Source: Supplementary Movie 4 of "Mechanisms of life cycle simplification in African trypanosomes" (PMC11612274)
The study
The authors compare genomes of tsetse-transmitted Trypanosoma brucei with those of clades that no longer need the fly. They use CRISPR-Cas9 to put gene sequences from those clades into a developmentally competent T. b. brucei line (EATRO 1125 AnTat1.1 J1339) and test the effects.

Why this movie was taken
It belongs to a set on FAZ41 (Tb927.11.3400), a component of the flagellum attachment zone. Here both alleles were replaced with the T. b. equiperdum type OVI sequence; other movies show the T. b. brucei sequence, another clade's sequence and add-backs. Live cells in HMI-9 medium were filmed between slide and coverslip at 40x, 100 images, one every 0.25 s (about 25 s). There is no fluorescent marker: background was subtracted and the image inverted, so cells should appear bright on black. Cells were tracked with TrackMate. The circles appear to mark cells detected in the current frame, and the coloured lines their tracks, drawn in full throughout; the meaning of the line colours is not stated. Single panel, no scale bar.

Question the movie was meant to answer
How do cells carrying this FAZ41 sequence move, and how far do individual cells travel?

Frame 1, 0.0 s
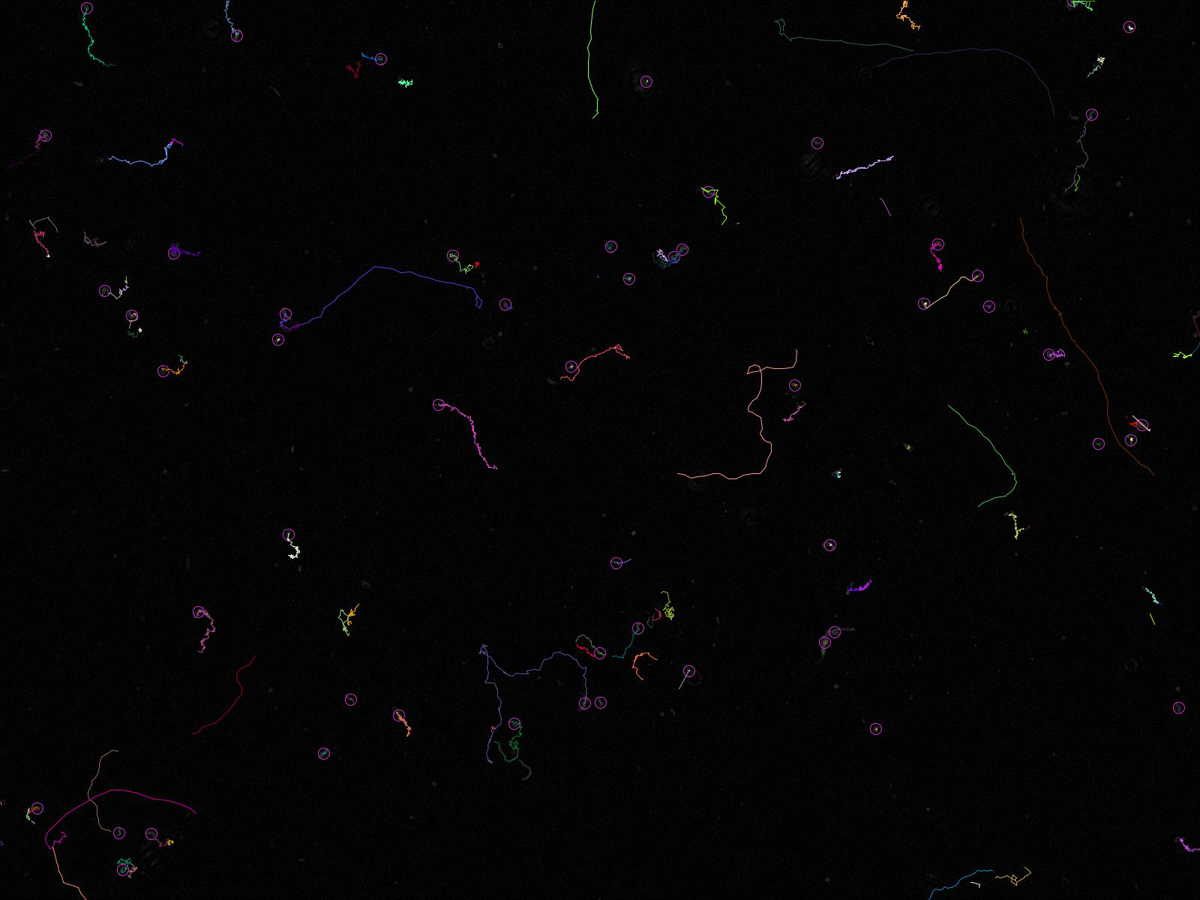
These are live African trypanosomes, almost certainly bloodstream forms given the HMI-9 medium. Each cell swims with a single flagellum attached along its body by the flagellum attachment zone (FAZ), which links the axoneme and paraflagellar rod to the microtubule corset beneath the cell membrane. In T. brucei generally, waves running from flagellar tip to base deform the whole body and pull the cell forward, tip first, while base-to-tip waves reorient it or make it tumble. Here both FAZ41 alleles carry the T. b. equiperdum type OVI sequence, so the movie probes whether a FAZ component from a lineage that no longer needs the fly still supports directed swimming.

At time zero the cells are sparse and mostly well separated, so most should swim independently. Focused cells are short, curved bodies about one hundredth of the field long; others blur into rings because they lie above or below focus. Their flagella are not resolved. Because the tracks cover the whole recording, they already preview a mixed population: many cells stay within short, tangled paths, as expected from tumbling or weak propulsion, while a few make long, smooth runs. Those runs point in different directions, which argues against bulk flow. Short tracks may also be fragments from cells leaving focus, and only comparison with the T. b. brucei sequence can show whether this restricted travel is due to FAZ41.

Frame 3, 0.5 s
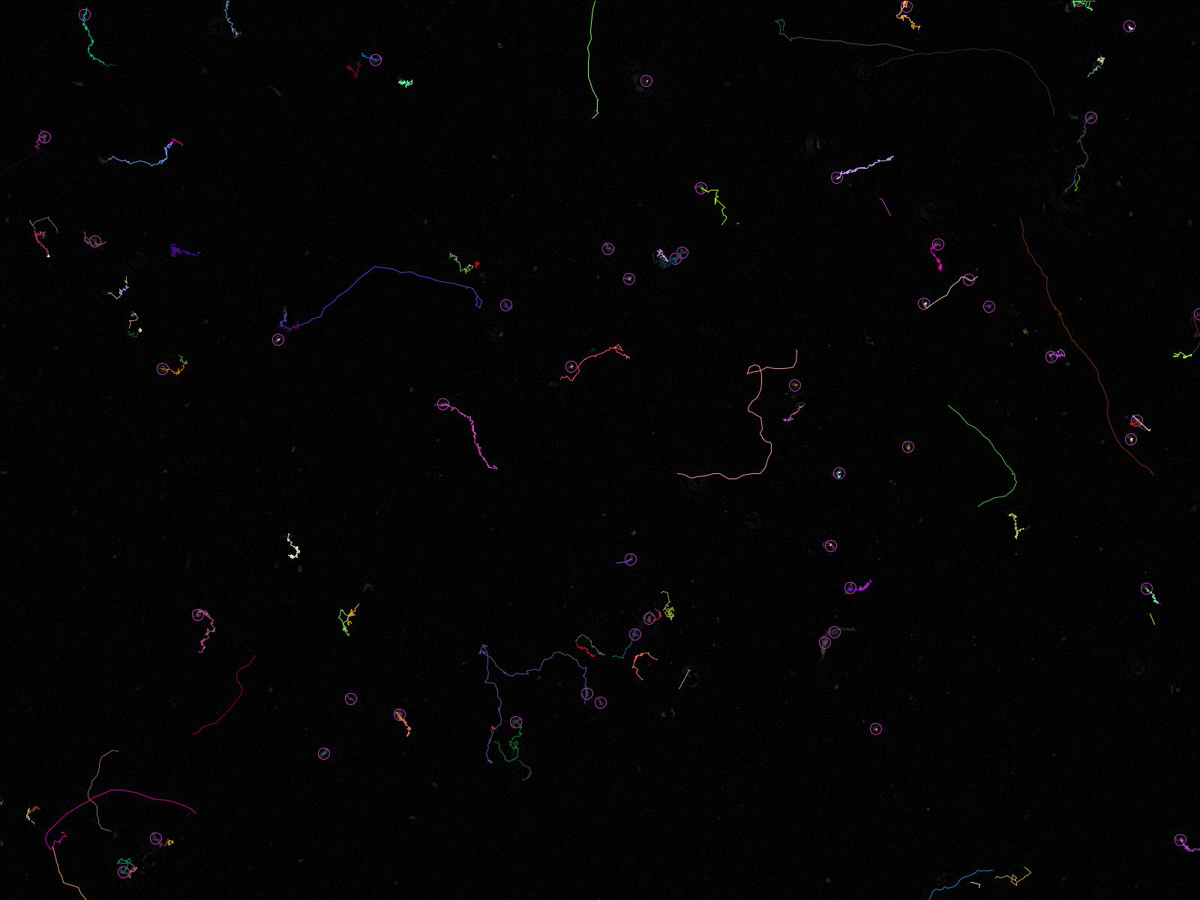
Over half a second the population already splits into cells that make headway and cells that do not. A few swim steadily: one at upper right advances along its path in the same direction at both steps, another, just below the centre, sets off along what will become one of the longer, winding routes, and a third moves off below and right of the centre.

Many others shift only slightly while their bodies change shape, curling or straightening between time points, so they are probably beating without net thrust. In other studies, bloodstream forms beat at about 18 Hz in forward swimming and 13 Hz in reverse (PMC3499580), so several waves probably passed along each active flagellum here; sampling four times a second cannot follow them. About a dozen marked objects are different: they are compact, smaller than the swimmers, and unchanged in place and shape. They may be dead cells or debris rather than trypanosomes that fail to swim.

Several cells also gain or lose detection within a single step without a corresponding swim, probably as they tilt, rotate or cross the focal plane. This strengthens the earlier caution that some short tracks are fragments rather than poor swimming.

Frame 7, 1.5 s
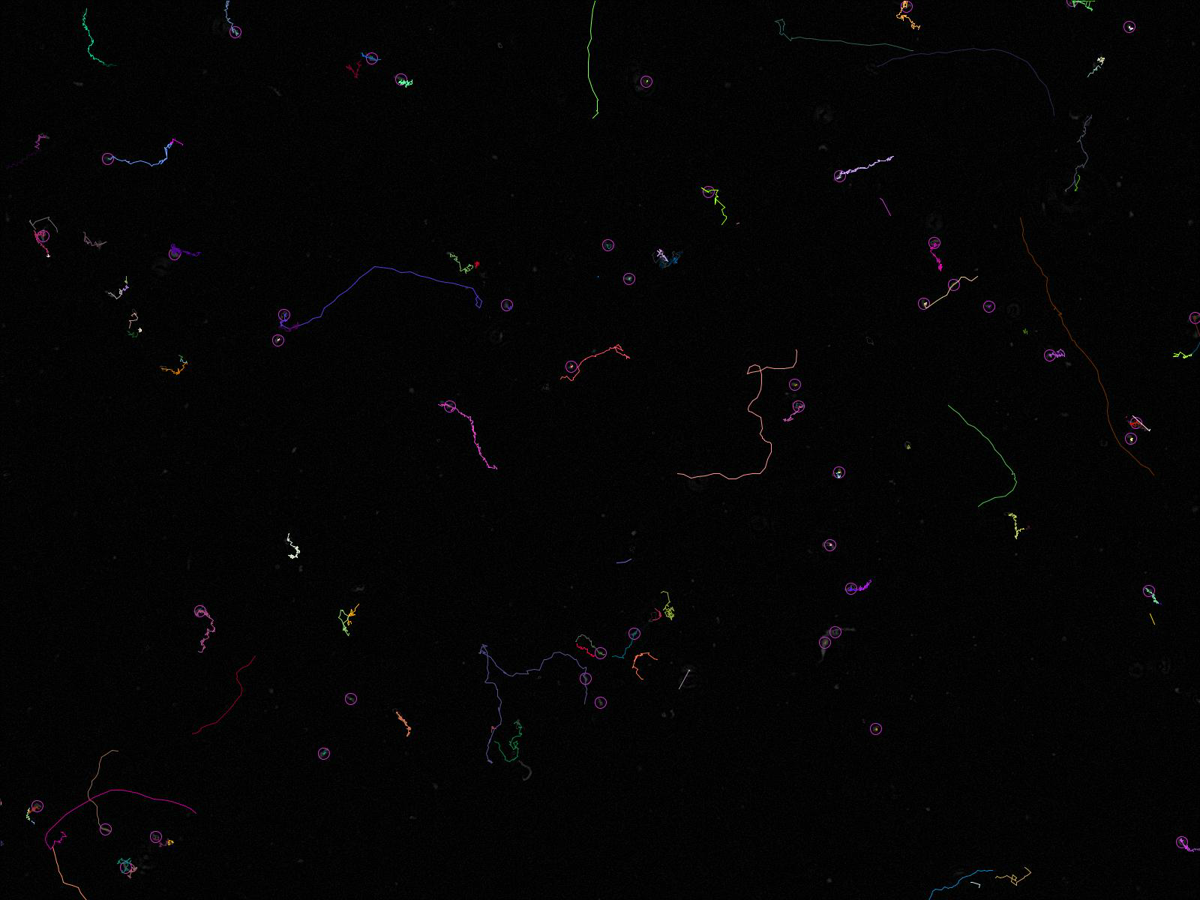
Directed swimming continues in a minority of these cells. The upper-right swimmer advances at every step along its gently bending path toward a small bright object that does not move, and the swimmer just below the centre progresses along its winding route. The cell below and right of the centre also moves on, then dims and loses its marker as it leaves focus, still travelling. Sustained headway over a second suggests that tip-to-base waves predominate in these cells, so this FAZ41 replacement does not abolish propulsion, although beating itself is unseen.

Many other cells remain within a small fraction of the distance the swimmers cover, and some wobble without net progress. Wobble with a changing body shape could come from cancelling waves or from beating while held by the glass; objects that stay fixed and keep their shape may not be live cells.

I should qualify my focus explanation for lost detections: one small object right of centre is still visible in place after losing its marker, so dimming near the detection threshold can also fragment tracks.

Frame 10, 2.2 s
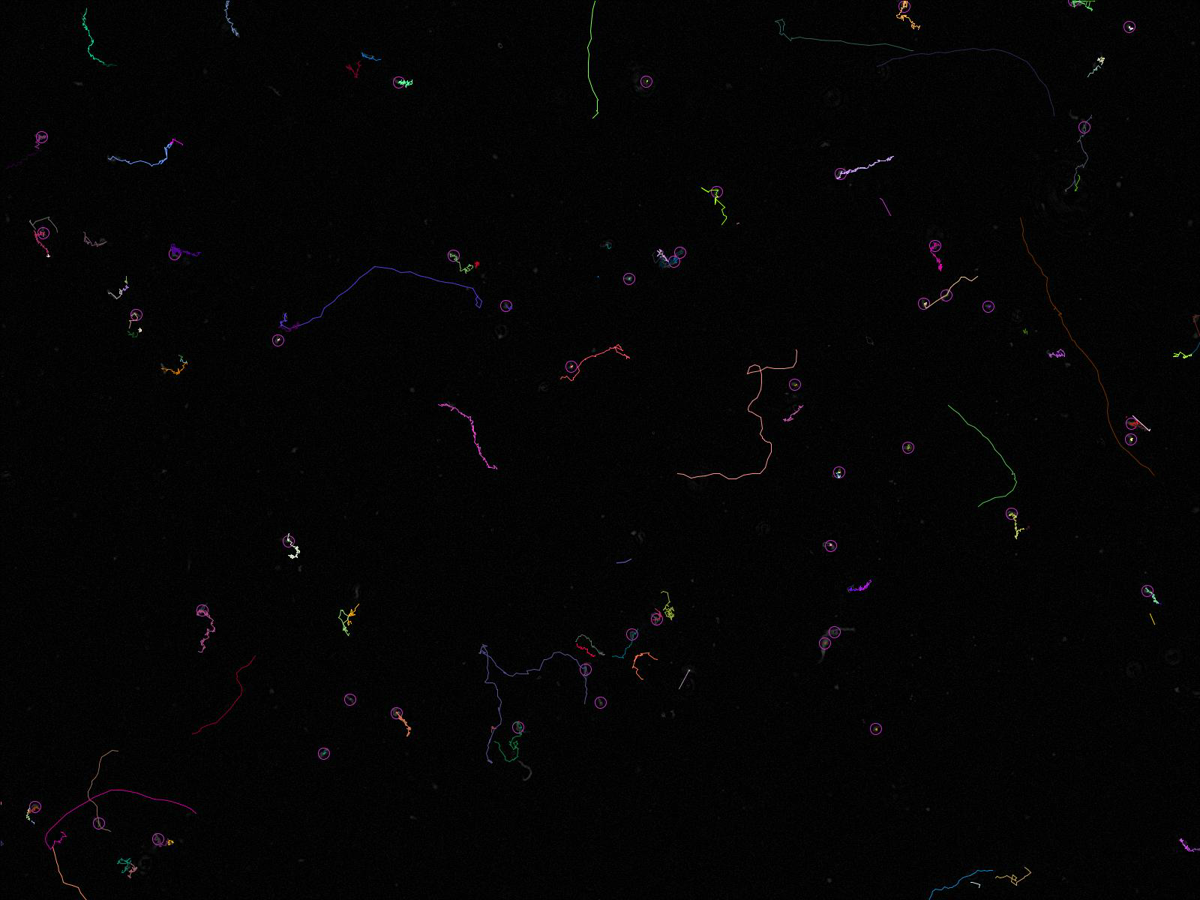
Net propulsion persists in the same small set of tracked cells. The upper-right swimmer keeps closing on the motionless bright object, the one below the centre gains only a little ground, and a third cell, near the lower-left corner, edges along the start of its curved route. Keeping a heading for over two seconds suggests that forward-driving flagellar waves still outweigh reversals in the upper-right cell, despite the replaced FAZ41.

Most other cells hold their place. One in the upper middle shifts sideways and then stops, probably a brief push that is not sustained, although body rotation could also move its detected centre.

Two small immobile objects right of centre lose and regain detection without moving, and the lower-left swimmer disappears for one time point, then reappears farther along. The cell that left focus below and right of the centre is still moving, blurred and unmarked. Missed detections therefore interrupt tracking of both still objects and swimming cells, so a lost marker says nothing about motility, and short tracks alone cannot be read as a FAZ41 defect.

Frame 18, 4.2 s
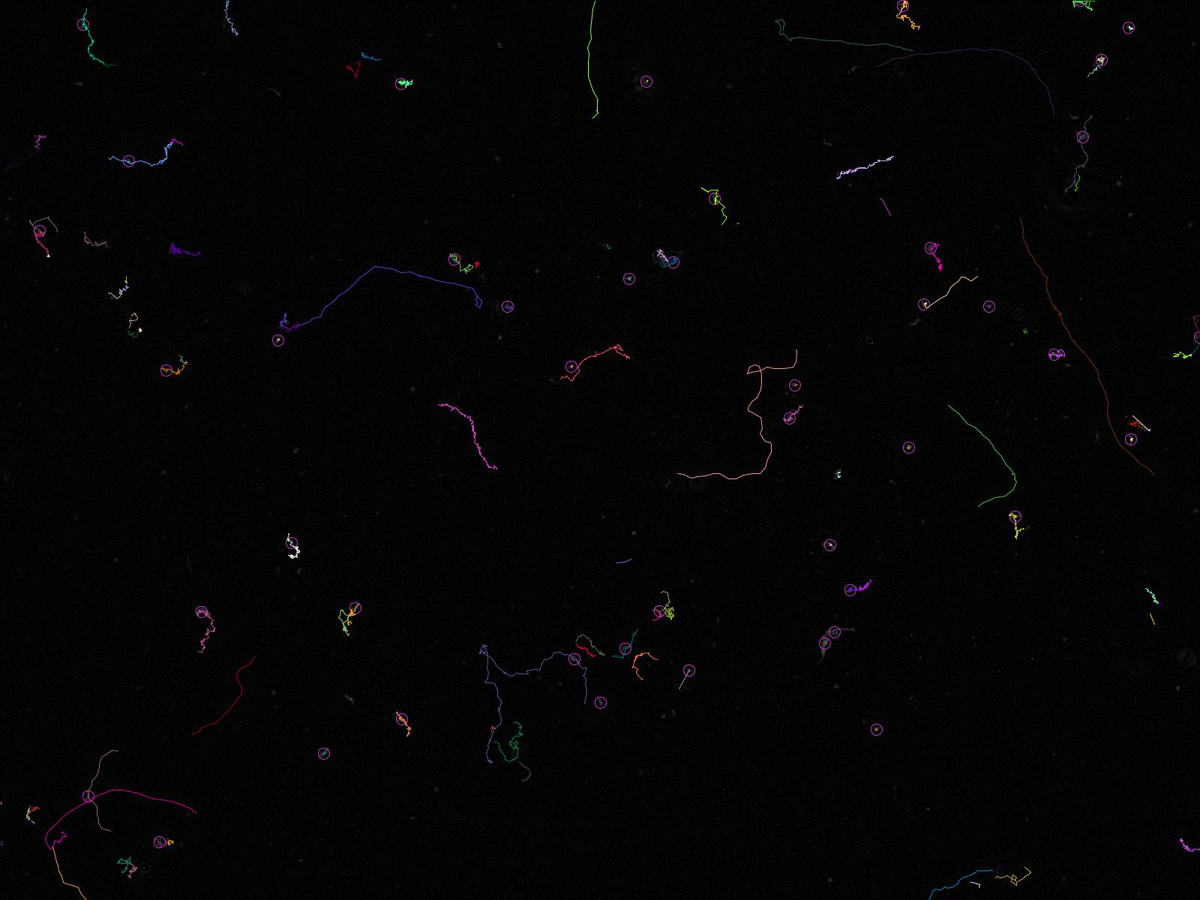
The upper-right swimmer reaches the motionless bright object, stops being detected separately by 3 s, and slips past. Its elongated body emerges on the far side by 3.8 s and continues without a marker, turning onto a new course at nearly its earlier pace. Its track therefore ended because the tracker could not separate the two, not because propulsion failed.

Among tracked cells, the lower-left swimmer now makes the clearest headway, following its curved route without reversing. Unmarked cells do as well or better: the one that had left focus below the centre is still swimming as a blurred ring, and another blurred cell, high and right of centre, comes into focus already moving. Blurring and sharpening along a run mean these trypanosomes also swim up and down through the medium.

The cell below the centre creeps forward and turns into the next bend, and a cell close by also edges along its path. Slow advance with turning fits forward waves interrupted by pauses or reversals, or drag from the glass. Most other tracked cells remain confined. Close encounters and movement in depth thus join missed detections as reasons that track length may underestimate travel in this FAZ41 line.

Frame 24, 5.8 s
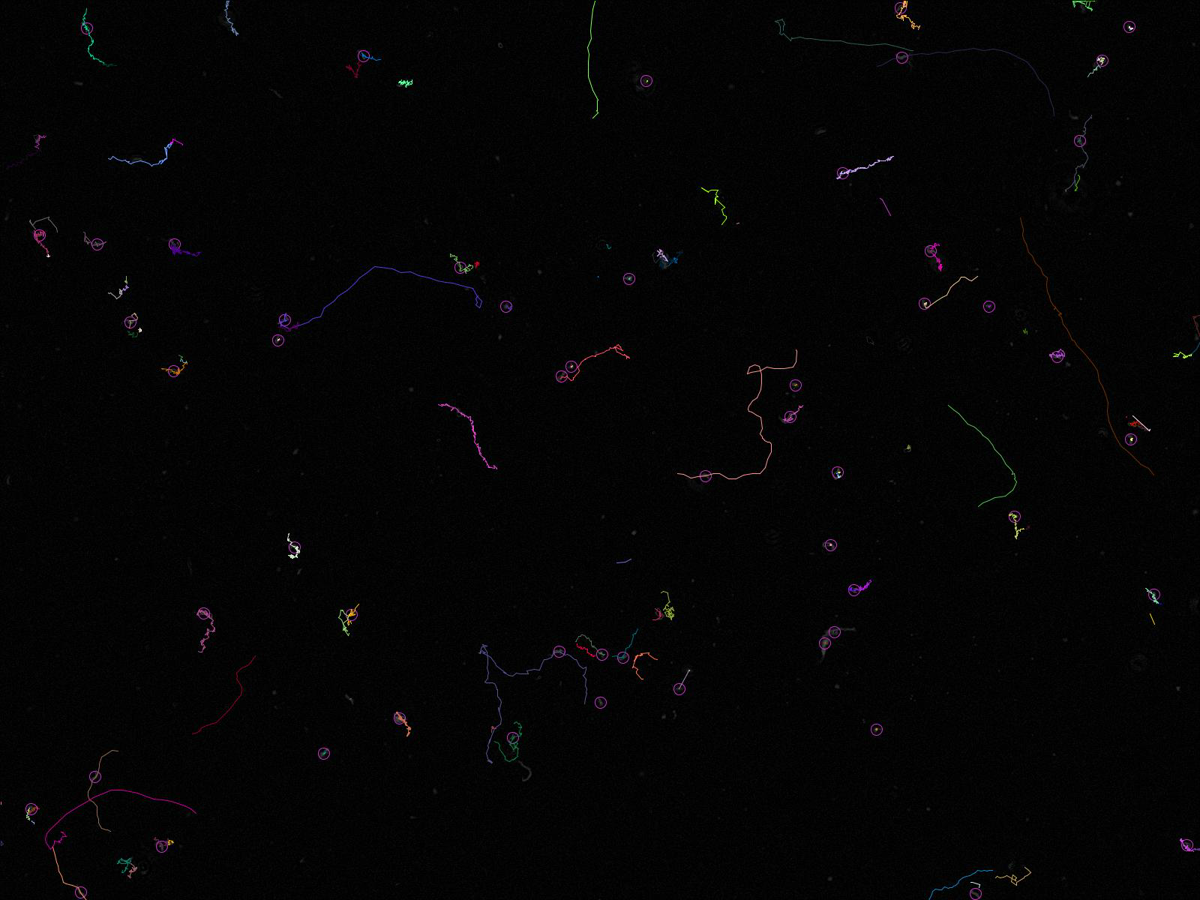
Two more trypanosomes turn out to be sustained swimmers. One, near the top and right of centre, is tracked from about 5 s and moves steadily along the start of a long arc. The other is picked up right of centre at 4.8 s and advances at every later step without reversing. Both cover ground about twice as fast as the lower-left swimmer, which holds its slower pace. A run this even implies mostly tip-to-base waves. Both swam into focus already moving: the second is the cell that left focus below the centre at about 1.5 s. FAZ41-replaced cells capable of directed swimming are thus more numerous than the markers at 2.2 s suggested. The upper-right swimmer also keeps going, unmarked, and is now blurring out of focus.

The slow cell below the centre gains a little more ground. Nearby, the tracker joins a fixed object to a separate blurred cell that crept up beside it; both remain visible, so the apparent jump is not a dart. Most others stay confined, and the new runs head differently from the lower-left cell, so flow cannot account for them.

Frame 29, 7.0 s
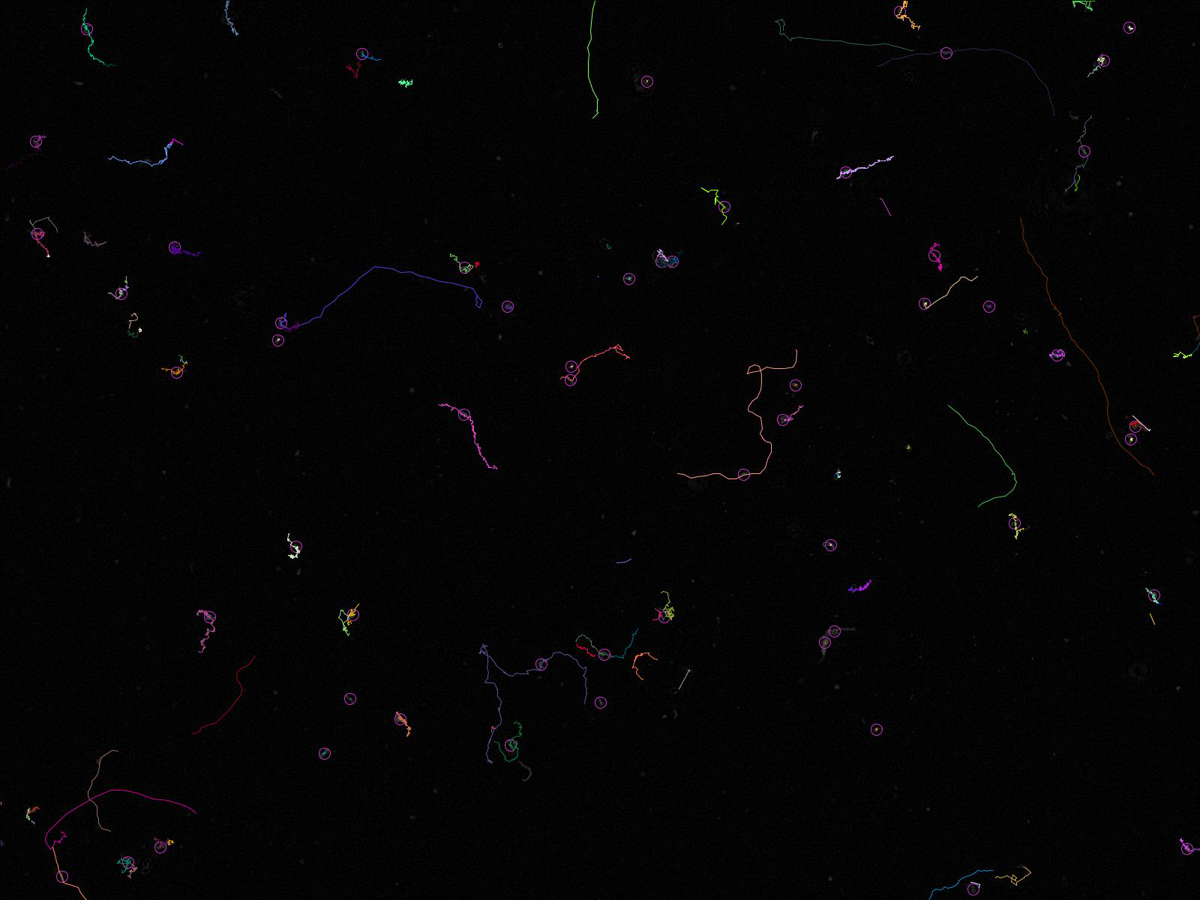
Steady propulsion continues in the four swimmers followed so far. The one near the top and the one right of centre each keep their heading, showing that forward-driving waves can dominate for over two seconds with the replaced FAZ41. The lower-left cell also advances, though more slowly. A further cell enters from the bottom edge near the lower-left corner and swims inward along a smooth path.

The cell below the centre no longer merely creeps. It gains ground at every step, now at a pace close to the lower-left swimmer's, and a neighbour moves the same way along its own path. The earlier slow phase was therefore not a fixed limit on this cell. Fewer pauses or reversals, or release from drag at the glass, could explain the change, but its beat is not resolved. These two move opposite to the two faster swimmers, again arguing against drift as the cause.

A cell left of centre only wobbles from step to step although its full track is fairly long, so slow or intermittent travel can still add up.

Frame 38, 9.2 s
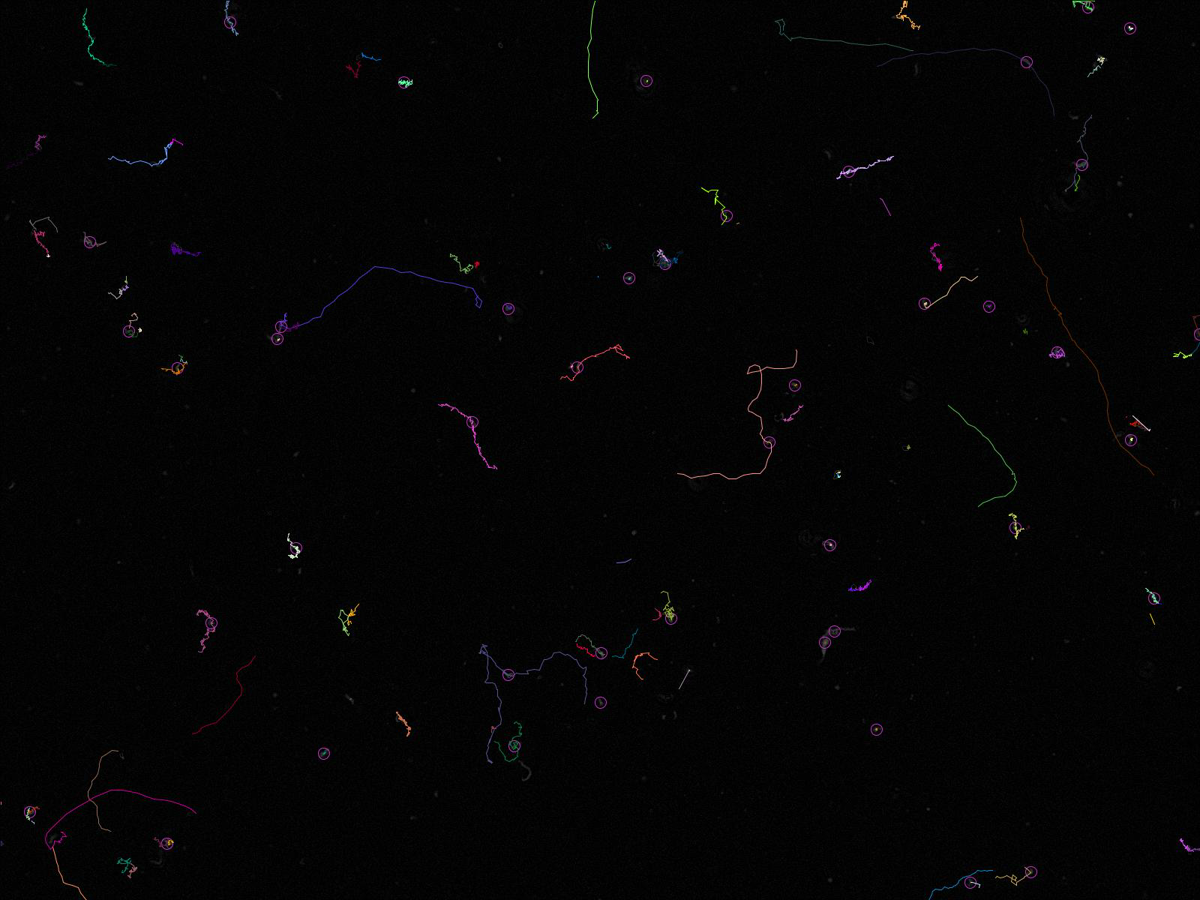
The swimmers begin to diverge, because steady propulsion proves to be a state a cell can leave. The cell right of centre runs evenly to about 8 s, rounds a sharp bend and, from 8.5 s, almost stops. The lower-left swimmer also stalls: after 8.5 s it loses its marker but stays visible at the end of its track, where its body folds and swings round without making headway. The cell that entered near the lower-left corner halts as well, at about 8.5 s. A switch from tip-to-base waves to mixed or reversed ones would turn and stall a trypanosome this way, and the folding of the lower-left cell fits tumbling, though contact with the glass could contribute.

The cell near the top keeps its pace and starts down its arc, so the stalls are not shared by all. The cell below the centre holds its moderate pace, while the neighbour that had moved with it reaches a resting cell and can no longer be told from it. The wobbling cell left of centre creeps along its path, supporting the idea that weak propulsion adds up. With the replaced FAZ41, speed thus varies within single cells as well as between them.

